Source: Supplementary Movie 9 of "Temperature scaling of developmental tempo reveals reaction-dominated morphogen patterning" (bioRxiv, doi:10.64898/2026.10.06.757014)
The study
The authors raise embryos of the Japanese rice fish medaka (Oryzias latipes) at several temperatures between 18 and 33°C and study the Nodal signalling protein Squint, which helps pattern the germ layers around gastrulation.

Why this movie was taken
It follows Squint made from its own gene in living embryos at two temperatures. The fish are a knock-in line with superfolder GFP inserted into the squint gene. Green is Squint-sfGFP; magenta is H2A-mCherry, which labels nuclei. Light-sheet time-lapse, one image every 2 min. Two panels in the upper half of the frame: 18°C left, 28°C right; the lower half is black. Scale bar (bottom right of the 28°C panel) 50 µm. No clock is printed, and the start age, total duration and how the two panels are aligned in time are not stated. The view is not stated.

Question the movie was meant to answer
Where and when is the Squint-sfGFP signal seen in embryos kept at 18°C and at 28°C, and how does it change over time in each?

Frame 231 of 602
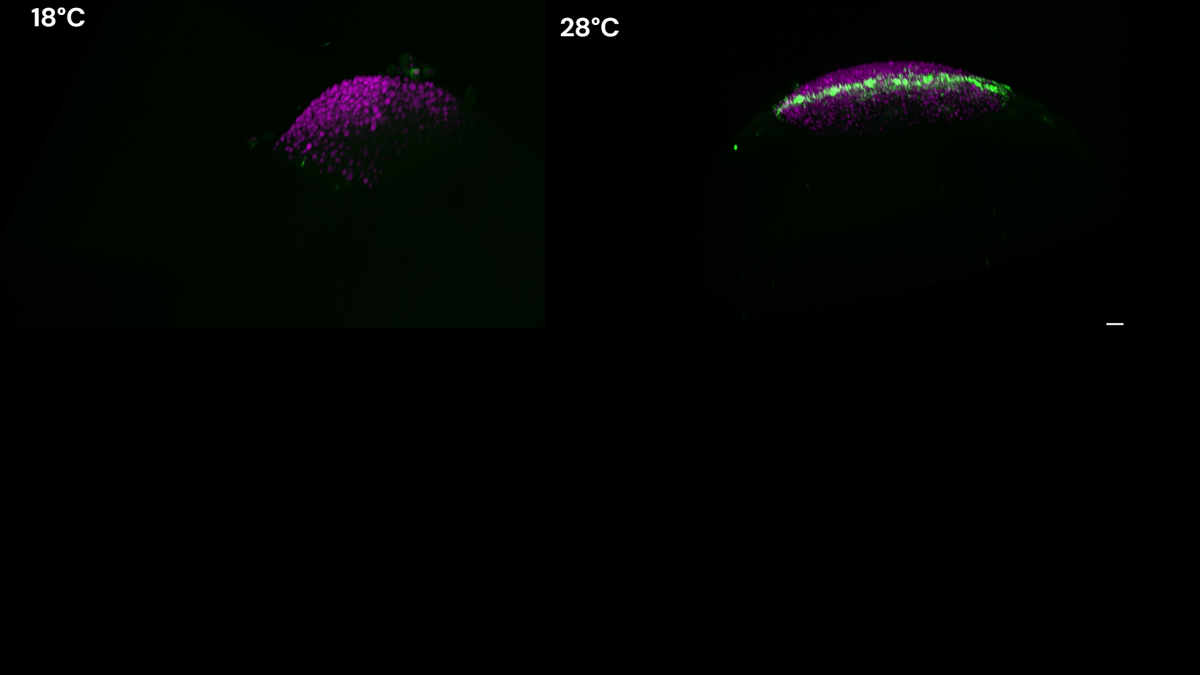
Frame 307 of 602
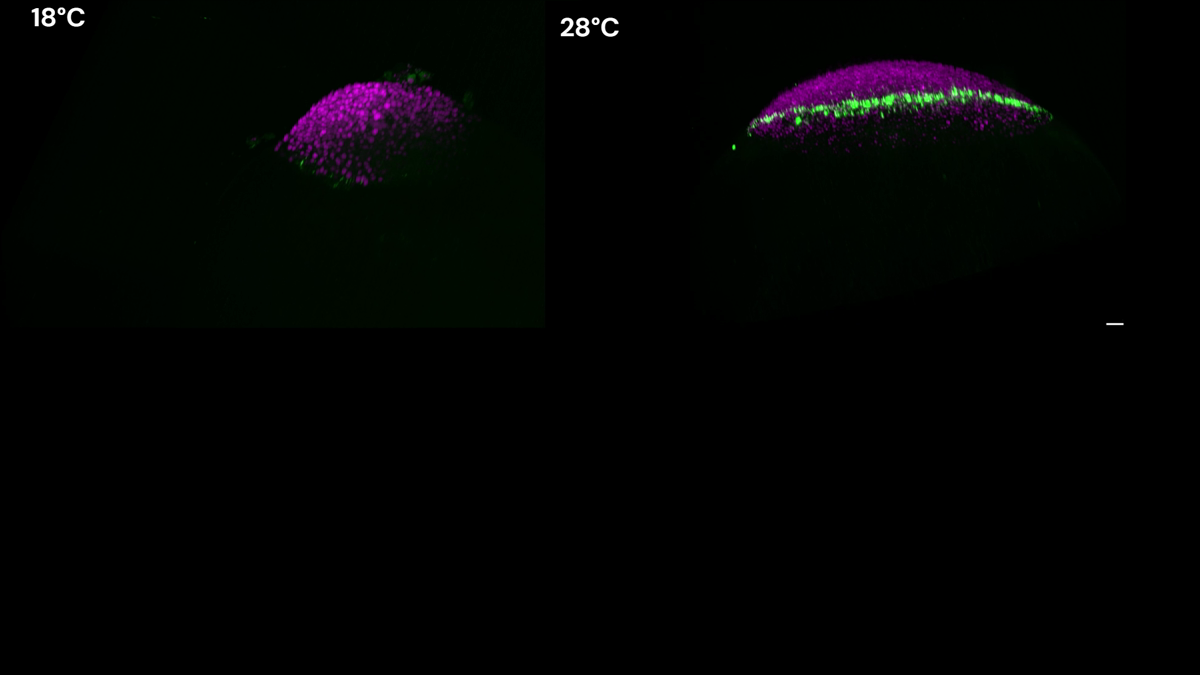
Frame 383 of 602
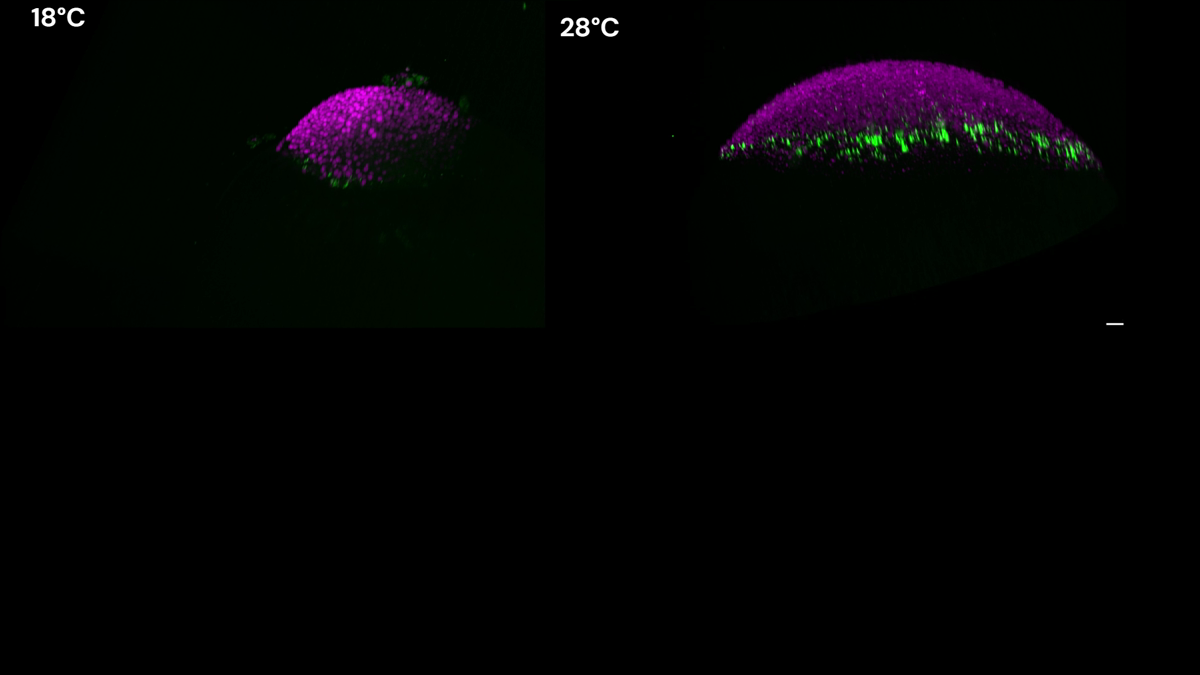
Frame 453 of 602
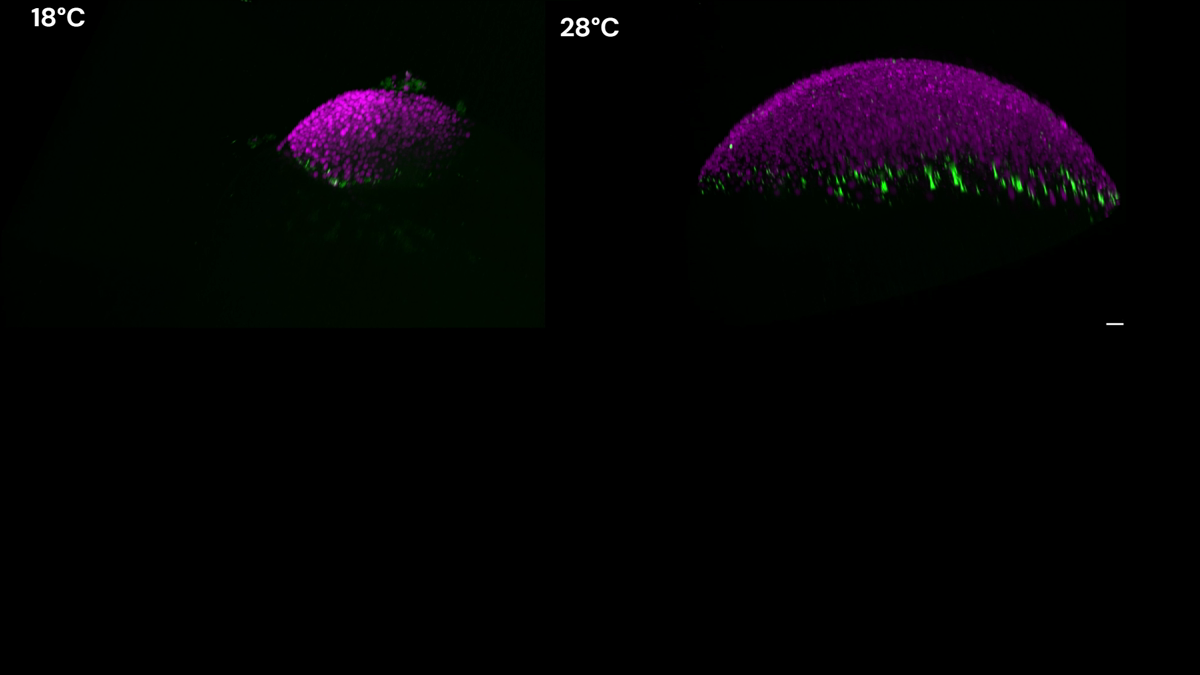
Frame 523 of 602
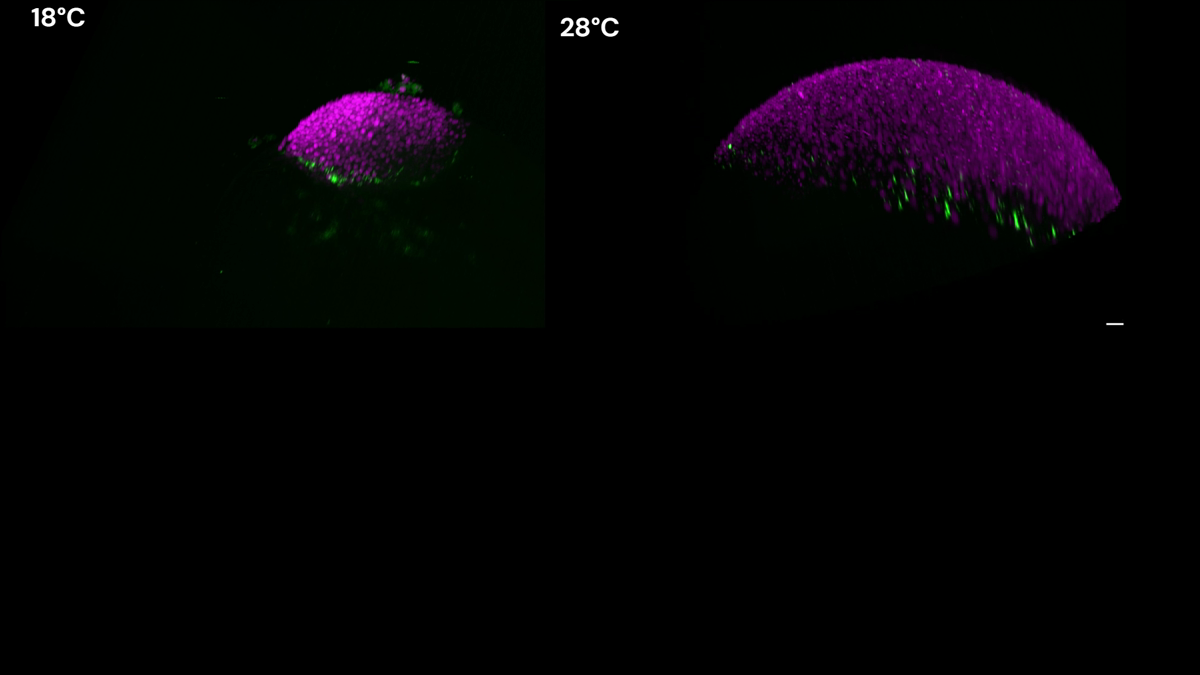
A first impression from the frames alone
Squint bands form in different tissue settings: inside a nuclear skirt at 28°C, at the outermost nuclear rim at 18°C. At 28°C the Squint-sfGFP band assembles between dense blastoderm and a wide skirt of sparse nuclei on the yolk side. At 18°C sparse yolkward nuclei are visible early (frames 79–206), but that flank fills in by about frame 307. When the band forms (515–595) it sits at the last visible nuclei with no clear skirt beyond. Squint onset may therefore be slowed differently from yolk syncytial or marginal cell behaviour, so cold may not simply stretch one timetable. View angle, depth or reporter strength in the syncytium could also hide a skirt.

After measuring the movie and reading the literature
Cold-raised embryos can have the outer nuclei too
In this movie the cold embryo seems to lack the fringe of scattered nuclei outside the Squint band that the warm embryo has, but two of the three 18°C embryos I could examine in this paper do have such a fringe, so the gap is not a general effect of cold; why this one embryo looks bare was not established.

What could not be tested comes first. No 18°C recording I examined shows Squint and a countable fringe of outer nuclei together, and there is no syncytial marker or volume. The one test of why this embryo looks bare went against the easiest answer, shading.

In teleosts the blastoderm sits on a yolk cell whose own nuclei lie outside the margin before the cells spread over them (zebrafish). The reader saw Squint-sfGFP form inside such a fringe at 28°C and at the edge of the labelled nuclei at 18°C, and asked whether cold separates the two timetables.

The picture is there, in one embryo per temperature. At 28°C, 68-94 spots extend 120-137 µm beyond the band. At 18°C the lowest bright nuclei stay at rows 182-188 and Squint appears on that line. Two details change. Puncta begin near frames 181-221, not 515. The early sparse nuclei are persistent tracks above a fixed edge, not a skirt that fills in.

The biological reading is not supported. Two of three 18°C embryos examined have the fringe. Fig. 1c shows it with a DNA dye at stage 13, as at the three other temperatures. Movie 8 shows sparse nuclei reaching at least about 75 µm out. They moved a median of 7 µm (13 tracks) while the dense sheet moved 26 µm (30 tracks), so the sheet closes on a slower outer population in the cold as well. Movie 9 is the third embryo. Neither Fig. 1c nor Movie 8 shows Squint, so they refute general loss of the fringe, not every timing shift.

Why is Movie 9's 18°C embryo bare? Label comes from injected mRNA, and fringe brightness was 6-26% of dense tissue in one 28°C embryo and 40-70% in the other. Beyond the 18°C band, mottled green grows while bare yolk stays flat, and one faint nucleus-like spot rises from 0.6 to 13.9 counts. The green resembles that around Movie 7's fringe nuclei. Against this, Movie 7's fringe added to the panel is found down to a quarter of its relative brightness, and shading of the margin is only about 0.3-0.7 of my reference. The fringe here is thus unusually weakly labelled, sparse or turned away; I cannot say which. I put label, shadow and view together at 60%, individual or side variation at 35%, a cold-driven shift at 4%.

The paper does not discuss the fringe, but Fig. 1c answers the main question. Counting dye-stained outer nuclei in Squint-sfGFP embryos fixed at matched band stages would settle the rest.

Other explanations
Really sparse or absent fringe in this embryo or on this side, unrelated to temperature (about 35%). For: the injection test would have found a fringe of ordinary brightness, and shading is too mild. Against: green tissue and one faint nucleus lie beyond the band; fringe width varies around single embryos in Fig. 1c.
Cold shifts Squint timing relative to outer nuclei (about 4%). For: only the two panels of one movie, n = 1 each. Against: 2 of 3 18°C embryos have the fringe, though neither source shows Squint, so a subtler shift is not excluded.
Early 18°C sparse nuclei are a skirt overrun before Squint starts (about 1%). Against: fixed edge and persistent tracks. 
Stage mismatch contributes but cannot be the whole cause: the 18°C margin has not advanced, yet a skirt precedes epiboly at 28°C.

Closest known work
Nearest opened: PMC2873407 (passages): zebrafish external yolk syncytial nuclei lie outside the margin before gastrulation. Same: outer nuclei beside the margin. Differs: no medaka, temperature or Squint imaging. 
PMC10703695 (passages): temperature and tempo in zebrafish and medaka from whole-embryo images; margin nuclei not addressed in the passages read. 
PMC7416079 (not opened, abstract only): Nodal release from the yolk syncytial layer in zebrafish. 
Left as new: nothing established; only the untested question of Squint timing against outer nuclei at 18°C.

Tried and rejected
Early 18°C nuclei as a transient skirt: rejected. Display threshold or shading alone: rejected as sufficient; my earlier 85% for label, shadow and view was lowered to 60% for this reason. Automatic nuclear-size comparison failed (too few spots), not used. Scale of the 18°C panel by circle fit: not attempted, outline too faint. Spot counts beyond the 18°C band without a green check: rejected for bleed-through.

